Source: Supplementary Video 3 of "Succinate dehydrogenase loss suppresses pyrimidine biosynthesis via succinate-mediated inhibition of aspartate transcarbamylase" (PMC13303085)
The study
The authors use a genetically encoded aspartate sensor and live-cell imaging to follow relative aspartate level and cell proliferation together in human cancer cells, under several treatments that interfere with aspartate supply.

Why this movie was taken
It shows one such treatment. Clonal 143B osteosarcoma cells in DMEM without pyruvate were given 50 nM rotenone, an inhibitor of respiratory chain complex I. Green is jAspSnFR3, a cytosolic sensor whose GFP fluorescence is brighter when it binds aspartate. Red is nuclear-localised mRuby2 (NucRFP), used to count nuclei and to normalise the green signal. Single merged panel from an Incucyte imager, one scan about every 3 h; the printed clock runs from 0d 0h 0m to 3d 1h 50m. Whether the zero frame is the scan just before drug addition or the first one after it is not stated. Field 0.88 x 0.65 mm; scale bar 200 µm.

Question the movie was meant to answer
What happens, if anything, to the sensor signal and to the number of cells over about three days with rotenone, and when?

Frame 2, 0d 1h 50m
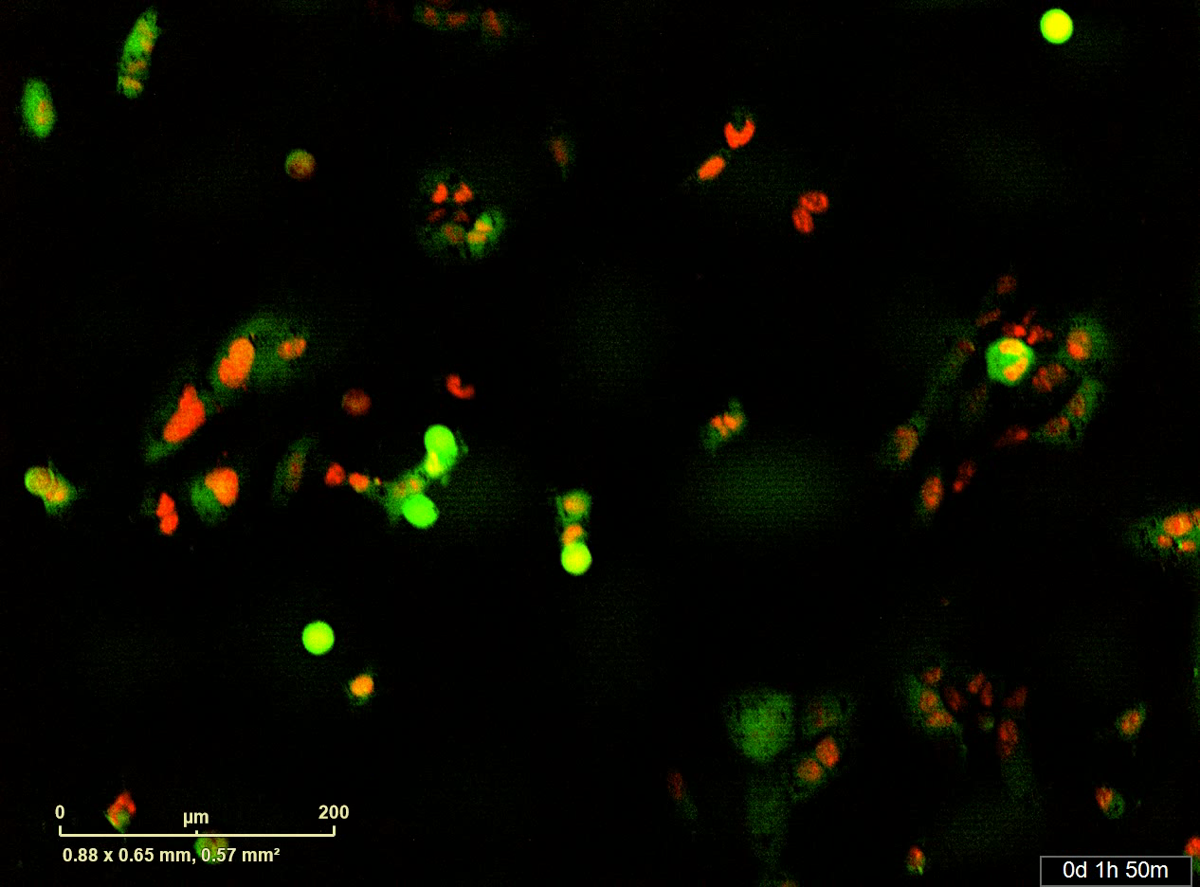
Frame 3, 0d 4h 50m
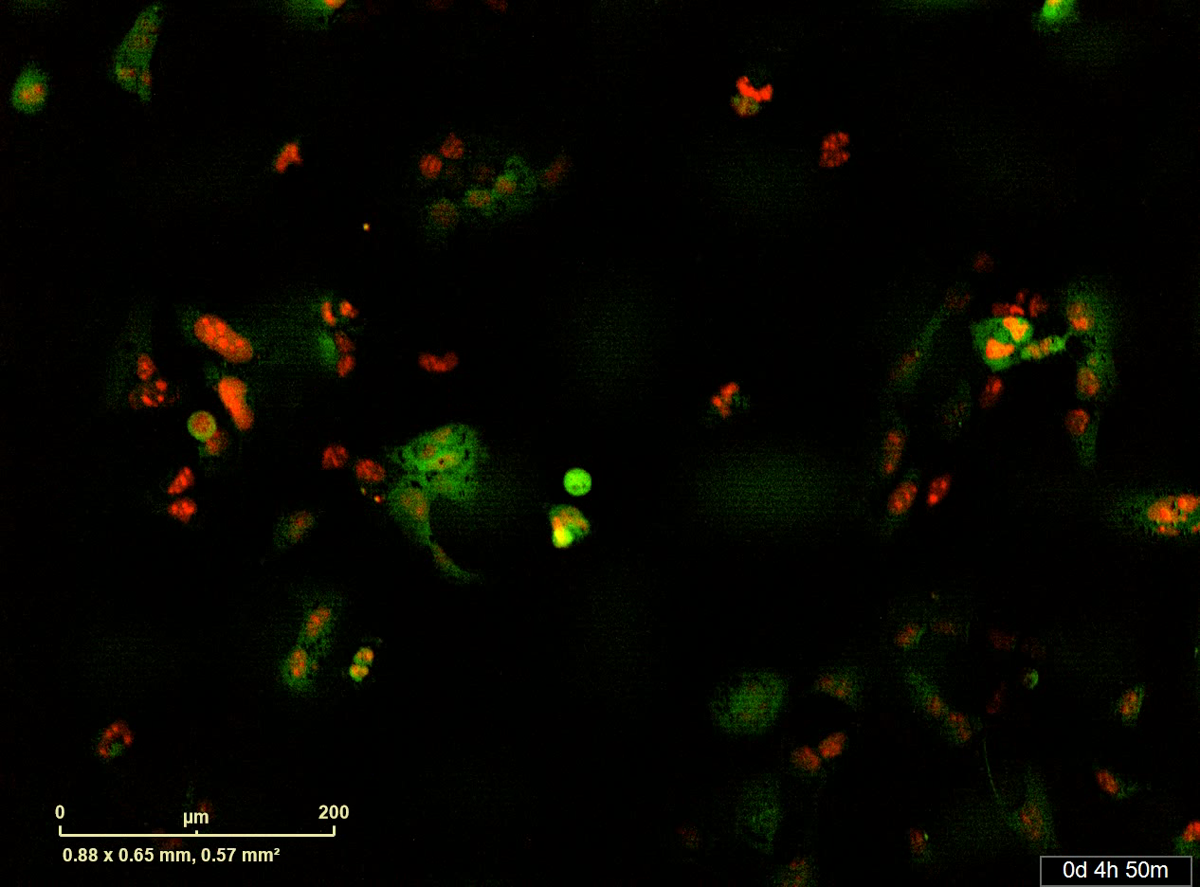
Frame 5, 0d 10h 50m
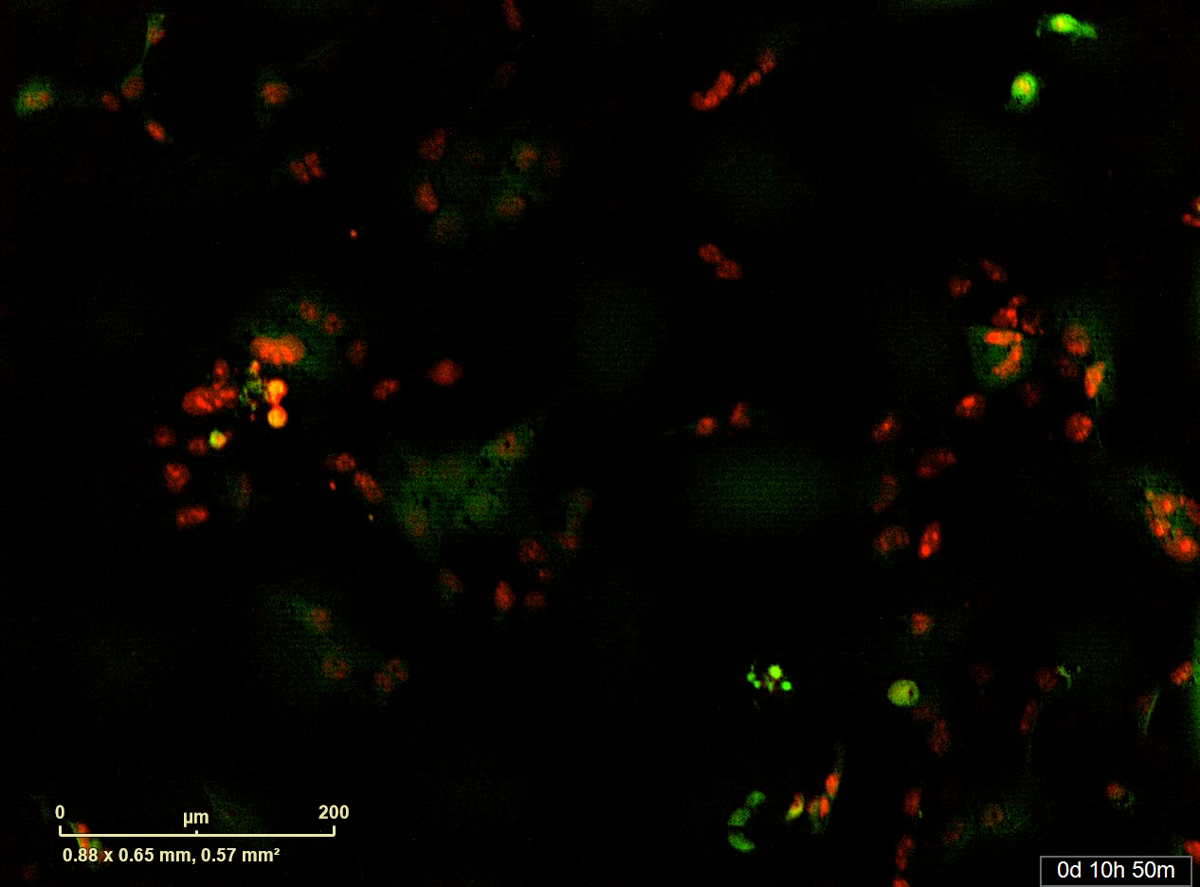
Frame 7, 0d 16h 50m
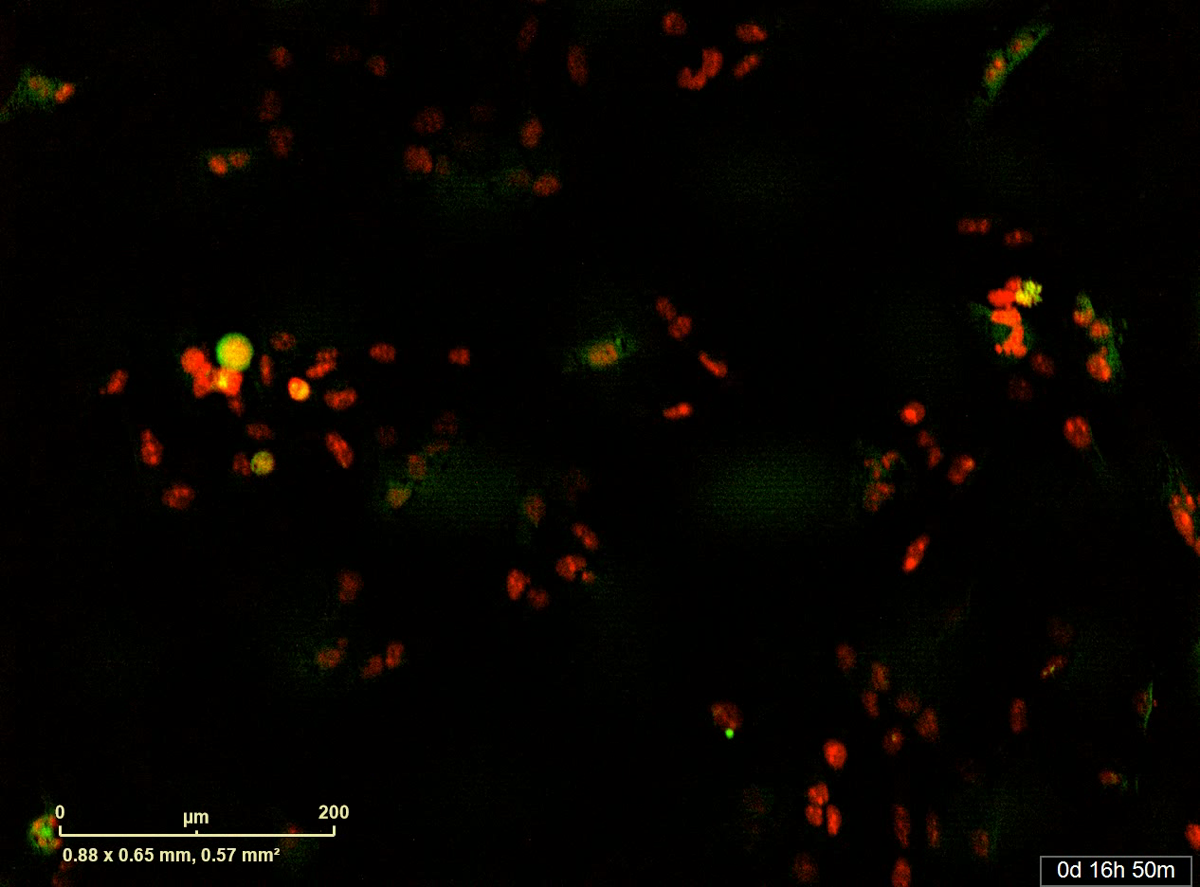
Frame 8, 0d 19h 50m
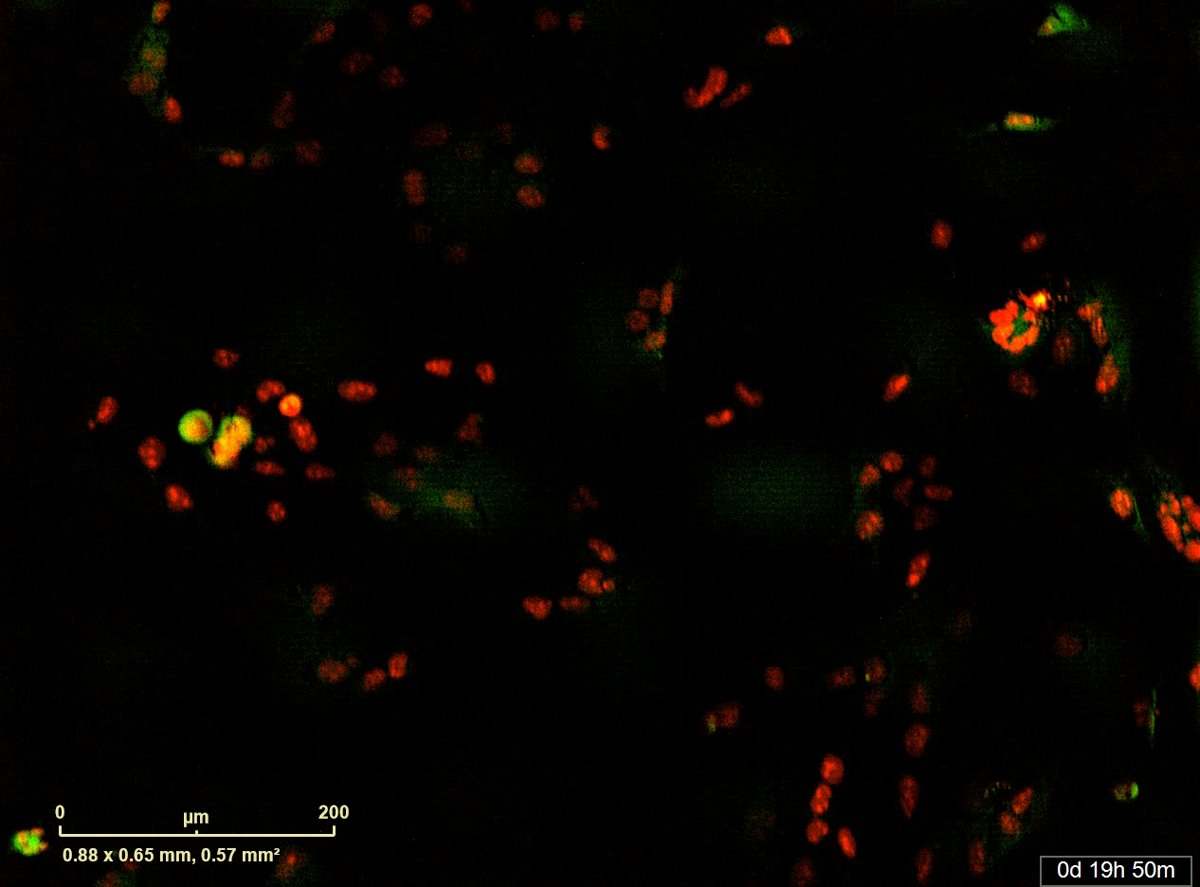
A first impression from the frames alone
Rounded cells, used as a thickness-matched gauge, hint at a sensor minimum around 1d 13h-1d 17h and a partial later rise. Seen: rounded cells are strongly sensor-dominated at 1h 50m and intermediate at about 7h 50m-13h 50m. Several are mRuby2-dominated at 1d 13h 50m-1d 16h 50m. The balance shifts back toward sensor at 2d 4h 50m-2d 7h 50m and in the left sphere at 2d 22h 50m-3d 1h 50m. Known: once the nuclear envelope breaks down, both proteins share one volume, so their ratio largely cancels the thickness problem that makes raw brightness unreliable. Inference: aspartate may reach a minimum and partly recover, too weakly to show in flat cells. The earlier notes treated round cells only as a confounder. The spheres are few and differ in expression, the early ones may be saturated, and some may be dying.

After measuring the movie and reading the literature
Round-cell colour shift reflects cell state, not aspartate
In one field of rotenone-treated cancer cells, the apparent dip and recovery of the aspartate signal in round cells is not borne out when like is compared with like, because rounding by itself strongly changes the colour ratio, and it does so in untreated cells too.

What could not be tested comes first. There is no aspartate-insensitive GFP control, no raw data and no second well, and the paper's figure images would not open. The round-cell gauge also had no working positive control: in the AA5 movie, where rebound is reported, it found no unsaturated sphere.

When a cell rounds up to divide, its nuclear envelope opens, so a nuclear red marker and a cytosolic green sensor share one volume. The reader used such spheres as a thickness-matched gauge and saw an aspartate minimum near 1d 13h-17h, then partial recovery. The spheres here do not show that. The earliest are green-saturated. At 1d 13h 50m the only object passing the mixed-sphere filter is already balanced (0.00 in a check, -0.19), much like the 'recovered' spheres of day 3. After 30 h there is no upward trend (rho -0.25, p 0.48, n=10). Even the expected early fall is not secure: p 0.035 becomes 0.13 or 0.17 when flat-like or repeated objects are dropped.

What does change the ratio is rounding. In 9 of 9 rotenone spheres with a measurable neighbour one frame earlier, the sphere had the higher ratio, by over 1 log2 unit in 7. Untreated cells behave alike, 10 of 11. Two sequences are clear by eye: a flat nucleus at -1.95 becomes a sphere at +0.20 and flat nuclei follow; the left day-3 cell goes from -1.86 to -0.05 while its total red hardly changes. Selecting spheres by ratio inflates these counts, and identity over 3 h is by proximity. The trough is made mostly of small red-dominated bodies or intact nuclei, not mixed spheres. One may persist for up to 36 h by eye, but automatic linking held only three frames. Mitosis and death are inferred, not measured.

A whole-field ratio recovers the AA5 rebound, so the video can show one. In the rotenone field it rises from 0.163 to 0.239 late, but from 0.125 to 0.129 without the ten brightest objects. Those include living-looking cells, so this does not exclude recovery in some.

The biology is already in print: a plateau after about 36 h and a modest rebound in the paper, and a small rise after two days in the preprint. A weak recovery may be real, but these spheres are not evidence for it. I judge a cell-state and selection artefact about 80% likely.

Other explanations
(1) True partial aspartate recovery made visible by spheres (about 5%; a small true rise in the wells is more likely than that). For: authors report a modest rebound and, in the preprint, a small increase after two days. Against: no late sphere trend; the one valid sphere in the trough is balanced. (2) Bright, partly dying objects drive a late green rise (about 50% as contributor, not exclusive). For: whole-field corrected ratio rises 0.163 to 0.239 from frame 18 to 26 but 0.125 to 0.129 without the ten brightest objects. Against: some of the ten are flat or newly rounded cells, death is not measured, and removing bright objects would also hide real recovery in a subset. (3) Expression differences between cells (about 50% as contributor): vehicle spheres have SD 0.82; the line is clonal, which limits this. (4) Saturation or bleaching alone (under 5%): saturation inflates uncertainty early, but late balanced spheres are largely unsaturated in green. The decisive tests, an aspartate-insensitive GFP and raw two-channel data over all wells, cannot be run here.

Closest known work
Nearest: PMC11870577 (the group's preprint, opened): 'a small increase in both aspartate and cell proliferation in rotenone treated cells after two days', possibly from rotenone degradation seen by LC-MS and/or alternative synthesis. Same biological claim, by population measurement; no sphere gauge. PMC13303085 (source, opened): same cells and drug, plateau after about 36 h and modest rebound. PMC10942590 (sensor paper, opened): rotenone lowers the signal, pyruvate restores it; nuclear-RFP and fused-RFP normalisation equivalent at steady state for populations; single rounded cells not addressed in the passages read. PMC10027318 (abstract only): alternative aspartate synthesis in SDH-deficient cells. What is left as new: only a technical caution, that with a nuclear reference the per-cell ratio jumps on rounding; this follows from the marker's location and is not a biological finding.

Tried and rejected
Claim of one red body followed for 36 h: weakened. Automatic linking held only from frame 14 to 16 and then lost it; continuity over frames 12-24 is by eye, with similar bodies detected in frames 17-24 but an 80 px gap between frames 16 and 17. Claim that spheres support a fall: withdrawn (p 0.13 and 0.17 on stricter sets). First detector admitted ordinary nuclei; replaced by a filter needing 65% green/red overlap. Crosstalk correction 0.17 x red does not change the conclusion but is unreliable when red is saturated. Whole-field ratio without bright regions does not rise (0.31 at frame 14, 0.30 at frame 26). Rotenone mitotic arrest was searched, not pursued.

